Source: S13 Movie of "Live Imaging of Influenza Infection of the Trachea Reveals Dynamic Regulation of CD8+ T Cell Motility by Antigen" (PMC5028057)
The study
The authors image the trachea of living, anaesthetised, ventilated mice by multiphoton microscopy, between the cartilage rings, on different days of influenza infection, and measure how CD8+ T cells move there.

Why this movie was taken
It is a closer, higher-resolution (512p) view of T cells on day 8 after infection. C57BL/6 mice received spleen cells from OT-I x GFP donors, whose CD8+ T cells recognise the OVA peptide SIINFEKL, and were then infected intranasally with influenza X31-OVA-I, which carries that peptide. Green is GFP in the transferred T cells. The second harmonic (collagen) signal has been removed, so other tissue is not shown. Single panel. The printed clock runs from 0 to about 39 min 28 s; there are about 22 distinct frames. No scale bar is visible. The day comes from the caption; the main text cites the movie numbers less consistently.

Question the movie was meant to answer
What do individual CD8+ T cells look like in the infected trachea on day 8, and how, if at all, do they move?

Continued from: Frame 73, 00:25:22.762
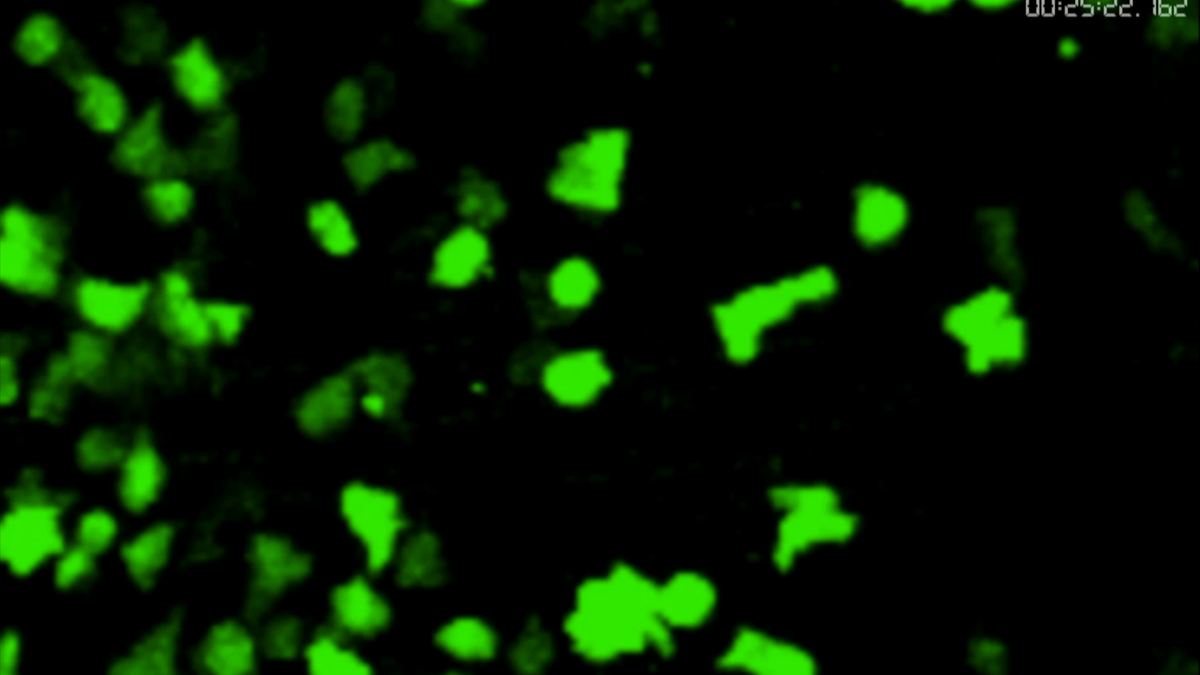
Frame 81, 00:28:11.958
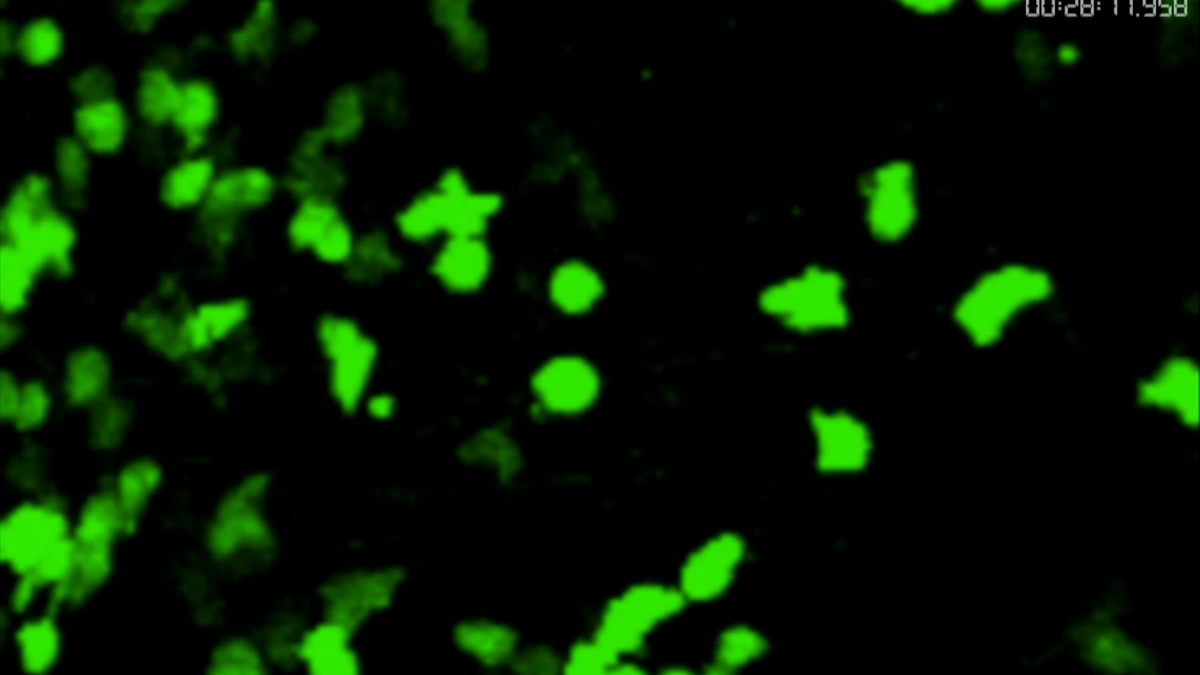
The former spindle T cell shows one full crawling step: its body has filled the place of the long arm and its old rear has been withdrawn, a net advance of more than half a body width. That arm was therefore a new front that won out, with actin extending it and myosin then drawing up the rear. The three-armed cell has probably become the compact, single-pointed one over a diameter away, so it too chose one direction.

The fast runner has probably stretched into a curved cell with little net travel, pausing or reorienting. A bright cell at the field edge could instead be the runner, or a new arrival.

In the lower pair, the sphere has probably elongated and moved outward, now touching its stretched partner only narrowly, so their long contact is loosening.

Both central cells hold, rounded. Their compact neighbour also holds although a bright, many-lobed T cell now presses against it, probably the angular cell missing nearby. The sparse-edge cell is extending again, so far without leaving.

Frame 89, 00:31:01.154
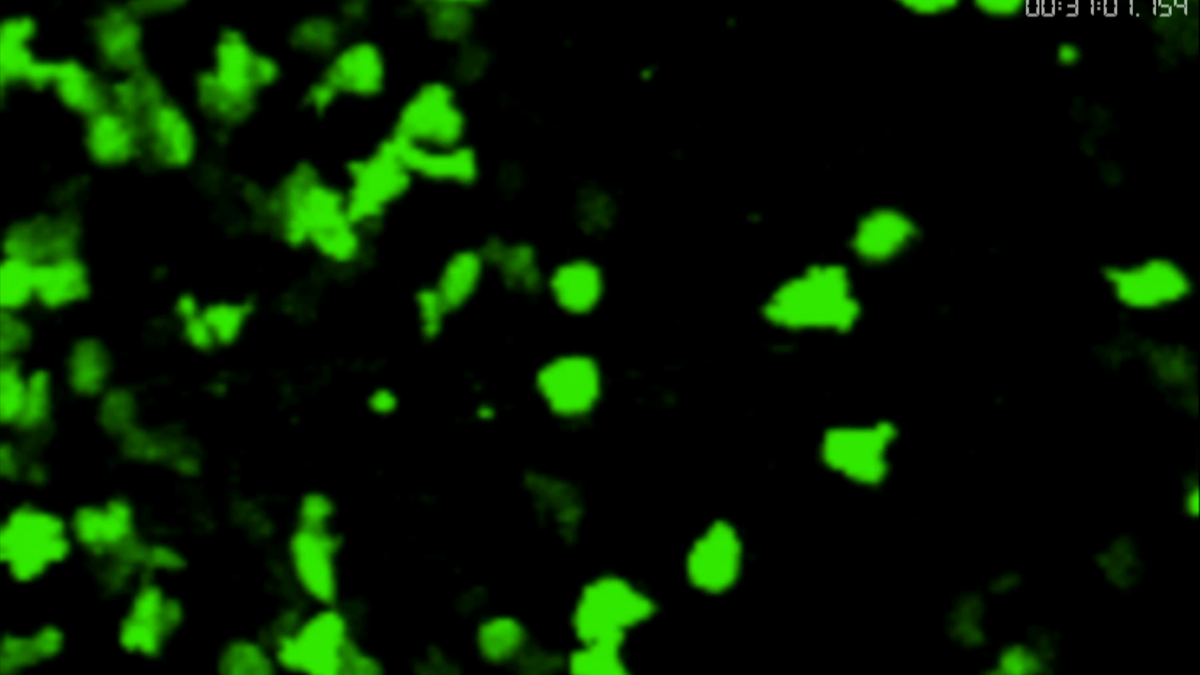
The anchored state can end: the compact T cell long held beside the central pair is no longer there in its rounded form. An oval body with a small, narrowly attached lobe lies near its site, so it has either stretched in place or left and been replaced. Its many-lobed contact has moved away, perhaps into the new chain of bright cells above. The break-up of that contact coincides with this change, but coincidence does not show that one cell dislodged the other. Both central cells still hold, and GFP fragments barely moved, so tissue drift is not responsible.

The lower pair has now separated fully, so its long contact was temporary. The curved cell has vanished, and a T cell over two diameters away trails a point toward that place; the runner may have resumed, though the former edge cell could have moved there instead.

The single-pointed cell has lost its point and grown a knob from another corner with little travel, suggesting that actin protrusion switched sites. The former spindle has broadened with almost no net travel. The sparse-edge cell, by contrast, has pulled in its extension and slid about half a diameter toward the former spindle, one of its largest shifts so far, so its hold may be weakening.

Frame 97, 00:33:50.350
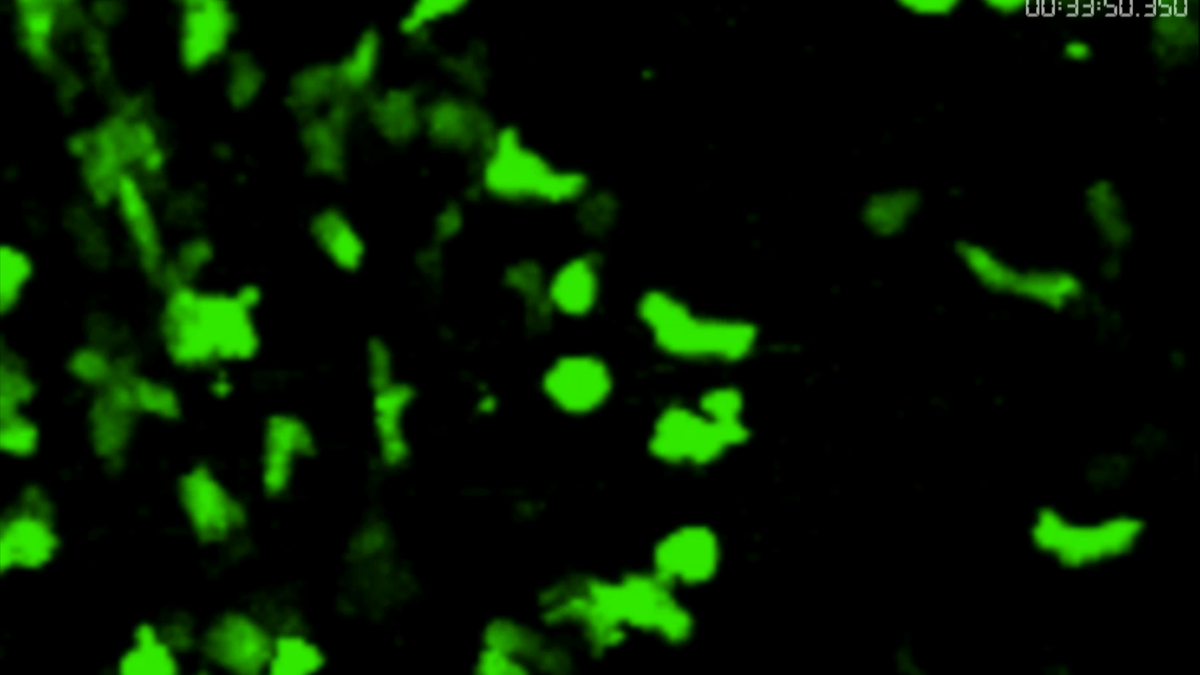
The T cells have gone from mostly holding to mostly moving: only about a sixth of the bright ones lie within half a cell diameter of an earlier position, against about half or more in every interval since 05:38. The change reaches the crowded group as well as the sparse border, and GFP fragments barely moved, excluding tissue drift. At the border, several cells crawl toward the denser population. The former spindle probably now appears as a long bent body about two diameters away. The knobbed cell has probably gone nearly three, roughly 10 µm/min if cells are 10 µm wide. Its small lobe faces away from the travel, so the knob was probably not a new front. A shared chemokine cue or matrix track could explain this, but identities are inferred across the gap.

The long-held sparse-edge cell is no longer bright at its site, where only a dim cell lies; it has probably moved to another depth, or left and been replaced.

Two slender curved cells have appeared farther out. If one came from the point-bearing cell, that point led rather than trailed, contrary to my last reading.

The compact central neighbour's site is now empty, favouring departure over stretching in place. Both central cells still hold; the upper has grown a small point. In the lower group, a rounded cell touches a ragged, spread one, so contacts can form anew. The chain above has broken up.

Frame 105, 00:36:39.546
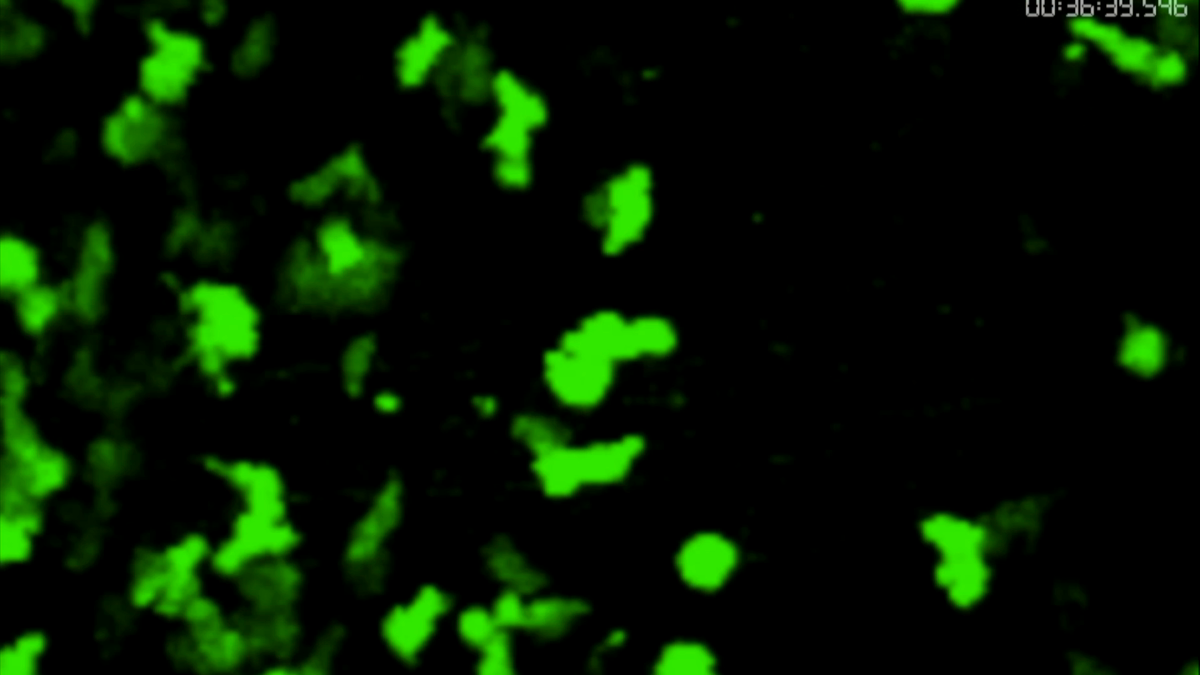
Arrest has probably ended for another long-held T cell, while crawlers keep entering from the sparse border and few cells anywhere keep their places. The upper central cell's site is now empty. It may have crawled outward to become the ragged elongated cell just above, or it may be hidden in the lobed body now pressed against the lower central cell. That body is probably the bent former spindle, which advanced about one and a half diameters. Together it and the lower cell cover little more area than those two cells did before, which favours departure of the upper one, although overlap could hide it. The lower cell stays put, so an apparent touch from a neighbour still does not dislodge it.

The knobbed cell has probably moved another two diameters toward the denser population and stretched, and one slender cell farther out has probably come a similar distance, becoming compact and lobed. GFP fragments barely moved, so this is crawling, at roughly 7 µm/min if cells are 10 µm wide. Its persistence supports a shared cue or track, unproven here.

In the lower group, the rounded cell has kept its shape and nearly its place, but its ragged partner has gone: another brief contact.

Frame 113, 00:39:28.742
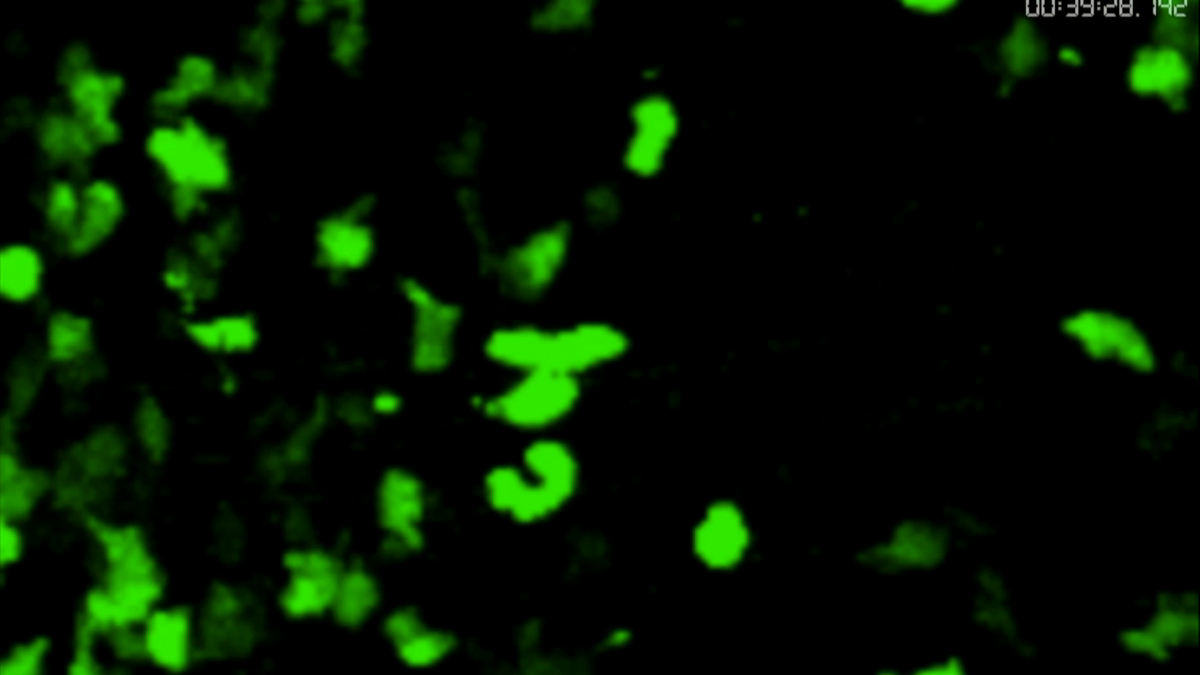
The last long-held central T cell has probably loosened too. A flattened body now lies most of a diameter from its site, toward the denser population, while GFP fragments barely moved. A narrow tip points that way, perhaps a new front, although a fragment beside it may add to that shape. Just above, the lobed body has spread into a long, pinched one, perhaps two cells, so the missing upper central cell could still be among them; swapped identities cannot be excluded.

The knobbed cell has probably slowed to under a diameter of travel and curled into a hook. Its two arms may be competing actin fronts, or it may be bending round something unlabelled. The rounded cell in the lower group has shifted about half a diameter and grown a small bump.

Over these 39 minutes, day-8 CD8+ T cells therefore remain mobile, but in phases: most moved at first, most held through the middle, and now fewer than a quarter of bright cells hold. They crawl, probe and pause, and even long arrest appears reversible. T cells in inflamed lung likewise switch between confined and straight migration (PMC5647329). What holds or guides these cells remains unseen.

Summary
Effector CD8+ T cells, descended from transferred OT-I cells, occupy the day-8 infected trachea and alternate between crawling and holding in place. From other work, actin pushes the front, myosin draws in the rear, and peptide recognition can slow the cell. Mobility comes in phases across the field: only about a quarter of bright cells keep their places up to 05:38, about two thirds to four fifths do between 08:27 and 19:44, more than half still do until 31:01, and only about a fifth do after that. Fixed fragments drift only slightly, so the larger shifts are crawling. Two central cells hold their sites until about 33:50 and 36:39, and a mostly rounded cell at the sparse edge stays near its site until about 31:01, putting out and withdrawing points. A probable sustained run spans 19:44-25:22, and the former spindle cell moves its body into a new arm by 28:11. After 31:01 the former spindle and other border cells crawl toward the denser population, the sparse-edge cell is lost from view at its site, the upper central cell probably leaves and the lower one probably loosens. Apparent pair and clump contacts form and dissolve throughout.

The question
The movie answers this partly. It clearly shows that day-8 T cells are not uniform or settled: they are spherical, lobed, ragged, tapered or hooked, and one site can show several shapes (00:00, 11:16, 39:28). Most crawl or reshape early and late; most hold in the middle, a few for half an hour; 16:55 to 19:44 shows the quiet state and 31:01 to 39:28 the release. In published tracking, most day-8 cells in this trachea moved at under 2 µm/min (PMC7444504), so this field's fast phases need not be typical. Frames about 2 min 49 s apart leave many identities inferred, no scale bar is visible, and cells change depth, so my speeds of about 7-12 µm/min are rough and overlapping cells need not touch. Without labelled targets, it cannot explain why cells stop or go.

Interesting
1. Holding rose and then collapsed across both crowded and sparse regions. Several long-held cells left, loosened or disappeared after about 28 min, within a wider release at about 31 min. This could reflect a shared cue, loss of antigen, imaging or anaesthesia effects, or chance. Confidence is high for the change in movement and low for a cause. In other work on this model, blocking G-protein-coupled (including chemokine) receptor signalling with pertussis toxin sped up day-8 cells, whereas blocking peptide-MHC slowed them (PMC7444504), so loss of antigen is not the obvious answer. Test with faster 3D imaging, a calcium reporter, H-2Kb blockade, and repeat fields in several mice.

2. Protrusion often failed to become travel. The sparse-edge cell repeatedly extended and withdrew points, whereas the former spindle followed its arm. Held cells may be firmly attached yet still probing. Confidence is high for the probing and low for the mechanism. Test with an F-actin reporter and integrin blockade.

3. Border cells moved toward the denser population from 31:01 to 36:39, suggesting a chemokine cue or matrix track. Confidence is low to moderate, because few cells moved and identities are inferred. Test by tracking many cells with collagen signal restored and chemokine receptors such as CXCR3 blocked.

